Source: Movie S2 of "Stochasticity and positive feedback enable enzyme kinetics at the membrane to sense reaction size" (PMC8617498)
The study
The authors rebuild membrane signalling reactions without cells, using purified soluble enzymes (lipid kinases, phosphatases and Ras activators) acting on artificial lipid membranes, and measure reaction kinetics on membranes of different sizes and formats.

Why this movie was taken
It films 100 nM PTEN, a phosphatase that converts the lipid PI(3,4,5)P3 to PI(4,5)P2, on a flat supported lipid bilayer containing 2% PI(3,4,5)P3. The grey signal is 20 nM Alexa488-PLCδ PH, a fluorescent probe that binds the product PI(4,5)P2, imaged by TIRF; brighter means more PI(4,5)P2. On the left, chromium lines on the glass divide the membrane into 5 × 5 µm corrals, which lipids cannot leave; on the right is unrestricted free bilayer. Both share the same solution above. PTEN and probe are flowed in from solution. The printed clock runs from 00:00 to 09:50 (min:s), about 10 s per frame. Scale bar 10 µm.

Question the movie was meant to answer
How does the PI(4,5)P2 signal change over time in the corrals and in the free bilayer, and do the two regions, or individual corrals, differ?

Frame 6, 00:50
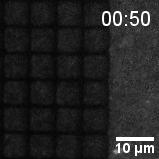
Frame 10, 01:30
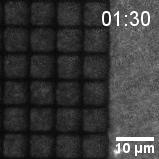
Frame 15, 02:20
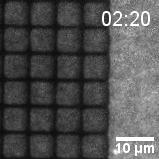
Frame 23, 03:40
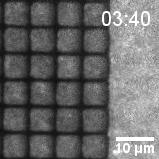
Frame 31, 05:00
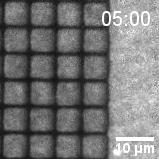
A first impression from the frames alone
Confinement to 5 µm corrals delays PTEN conversion of PI(3,4,5)P3 although the enzyme solution is shared. Seen: bound PH domain rises in both regions. The free bilayer is almost level by 05:00, while the corrals keep gaining until about 07:40. In the notes' measurements, the free-to-corral ratio falls from about 2.0 to about 1.34, and half of each region's own plateau is reached at about 95 s (free) and 150 s (corrals). Fixed dimming over chromium cannot change the ratio, so the delay is kinetic. Known: product PI(4,5)P2 prolongs PTEN's stay on membranes. Inference: a large membrane pools product and bound enzyme, whereas each small membrane must sustain its own feedback, so membrane size alone lowers the average rate. A ceiling on probe binding would act at equal product density and would not flatten the free bilayer first. PTEN is unlabelled, so the cause is not seen.

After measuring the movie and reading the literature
Small membrane patches slow PTEN's lipid conversion
PTEN reaches half conversion about 1.6 times later on 5 µm membrane squares (23 of 23 measured) than on open membrane under the same solution; this is the paper's own main result, though the delay is larger than a re-run of the paper's random-number model gives at the real square size.

What could not be tested comes first: PTEN is unlabelled, corral size is not varied and raw counts are not available, so the movie shows a delay and not its cause.

PTEN removes a phosphate from PI(3,4,5)P3, and the PI(4,5)P2 it makes helps hold PTEN on the membrane. The movie compares this reaction on 5 µm squares and on open bilayer beneath one solution.

The first reader's observation is right. Scaled to its own plateau, open membrane is half converted at 95 s and the corrals at 149 s; 23 of 23 corrals lag (137-165 s) behind 8 of 8 free tiles (93-98 s). The free-to-corral ratio stays near 2.1 for over two minutes, then falls to about 1.37. Nothing is clipped or duplicated, and the lag survives other plateau windows, offsets and gamma.

Of five other movies opened, one with feedback, PIP5K, lags strongly. OCRL and PTEN lacking its binding part do not lag. Two movies are less tidy: PTEN on a substrate without strong feedback lags about 15%, and PTEN with an added product-binding domain only 9-12%. The paper's averages over many corrals separate these two (Fig. 3); these small fields do not. Feedback is therefore well supported by the paper and only partly by the movies.

None of this is new. The delay is the paper's main result, stated in the text and plotted in Fig. 2C and Fig. S2A, with the uniformity of the corrals.

One point remains. 'Pooling' cannot work alone, because area cancels in a well-mixed deterministic system. The authors invoke chance: few enzymes bind, so feedback is weaker. Their simulations use 0.16-1 µm2; the corrals are 25 µm2. With their constants, my approximate version reproduces the small-membrane slowing but gives a half-time ratio of 0.999 at 25 µm2, with 3.6% spread. The observed spread, 5%, is similar; the observed 57% delay is not. A generic model agrees, and PIP5K shows the same mismatch. The corrals are slower from the first 30 s.

Another size effect may therefore contribute, such as enzyme lost at the chromium edge. Against that, beads and liposomes show size effects without edges, published PTEN dwell is short, and the free bilayer shows no gradient at the barrier. A 12 s gradient across the array is unexplained. Other rate constants were not scanned, and Fig. S4, full-length PTEN with PS, was not viewed. Corrals of equal area but different perimeter, with labelled PTEN, would decide.

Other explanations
Chromium-edge loss of retained enzyme or lipid (about 18%, inferred, untested): would slow all corrals evenly and spare short-dwelling enzymes. Against: beads and liposomes show size effects without edges; published PTEN dwell is short, dissociation 16-28 per s; no half-time gradient in free bilayer beside the barrier, though lipid mixing could hide one.
Lower starting PI(3,4,5)P3 in corrals (about 8%, starting lipid not measured): corral plateau is lower here (1.37). Against: plateau ratio does not follow lag across movies (PIP5K 1.05 with large lag; PTEN without binding part about 1.9 with none).
Display or camera nonlinearity (about 3%): raw counts not available. Against: no clipping; OCRL ratio stays 1.15-1.27 over similar greys; PIP5K regions end nearly equal yet differ 3.7-fold early.
Uneven solution delivery (about 4%): the 12 s column gradient and the small S5 lag count for it. Against: free half-time is flat to the barrier, then jumps 1.5-fold at the array edge; S3 shows no lag.
Fixed dimming over chromium: cancels on scaling; excluded for the lag.
Probe saturation or depletion (about 2%): paper says generally under 0.1% of PI(4,5)P2 is probe-bound.

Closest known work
Nearest: PMC8617498 (source, opened): same experiment, delay, corral uniformity and feedback inference. Left as new is only the model check at 25 µm2.
PMC7048775 (opened, passages): single-molecule PTEN; PI(4,5)P2 lowers dissociation from about 28 to 16 per s (1 to 10%). Same feedback, no confinement seen.
PMC5813967 (opened, passages): sigmoidal, autocatalytic PTEN kinetics on supported bilayers; no membrane-size comparison seen.
PMC9470164 (abstract only): PIP5K cooperative product binding.
PMC4687633 (abstract only): theory, confinement size sensed through protein clusters.
PMC3030564 (abstract only): theory, confinement noise shifts relaxation kinetics. Searches: checks.

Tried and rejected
Clipping, duplicated frames, offset, gamma, plateau window. Chromium dimming. Gradient in free bilayer towards the barrier: none. Plateau brightness as proxy for starting lipid: does not follow lag. Column gradient: main movie fastest beside the free bilayer, S8 slowest there (28.3 against about 21 frames), S3 and S6 no clear trend; unexplained, too small in the main movie to make the lag. Copy-number noise as complete cause: too little delay for the spread seen, model results only. My first statement that all five movies fit the feedback split was too strong: S5 does not.

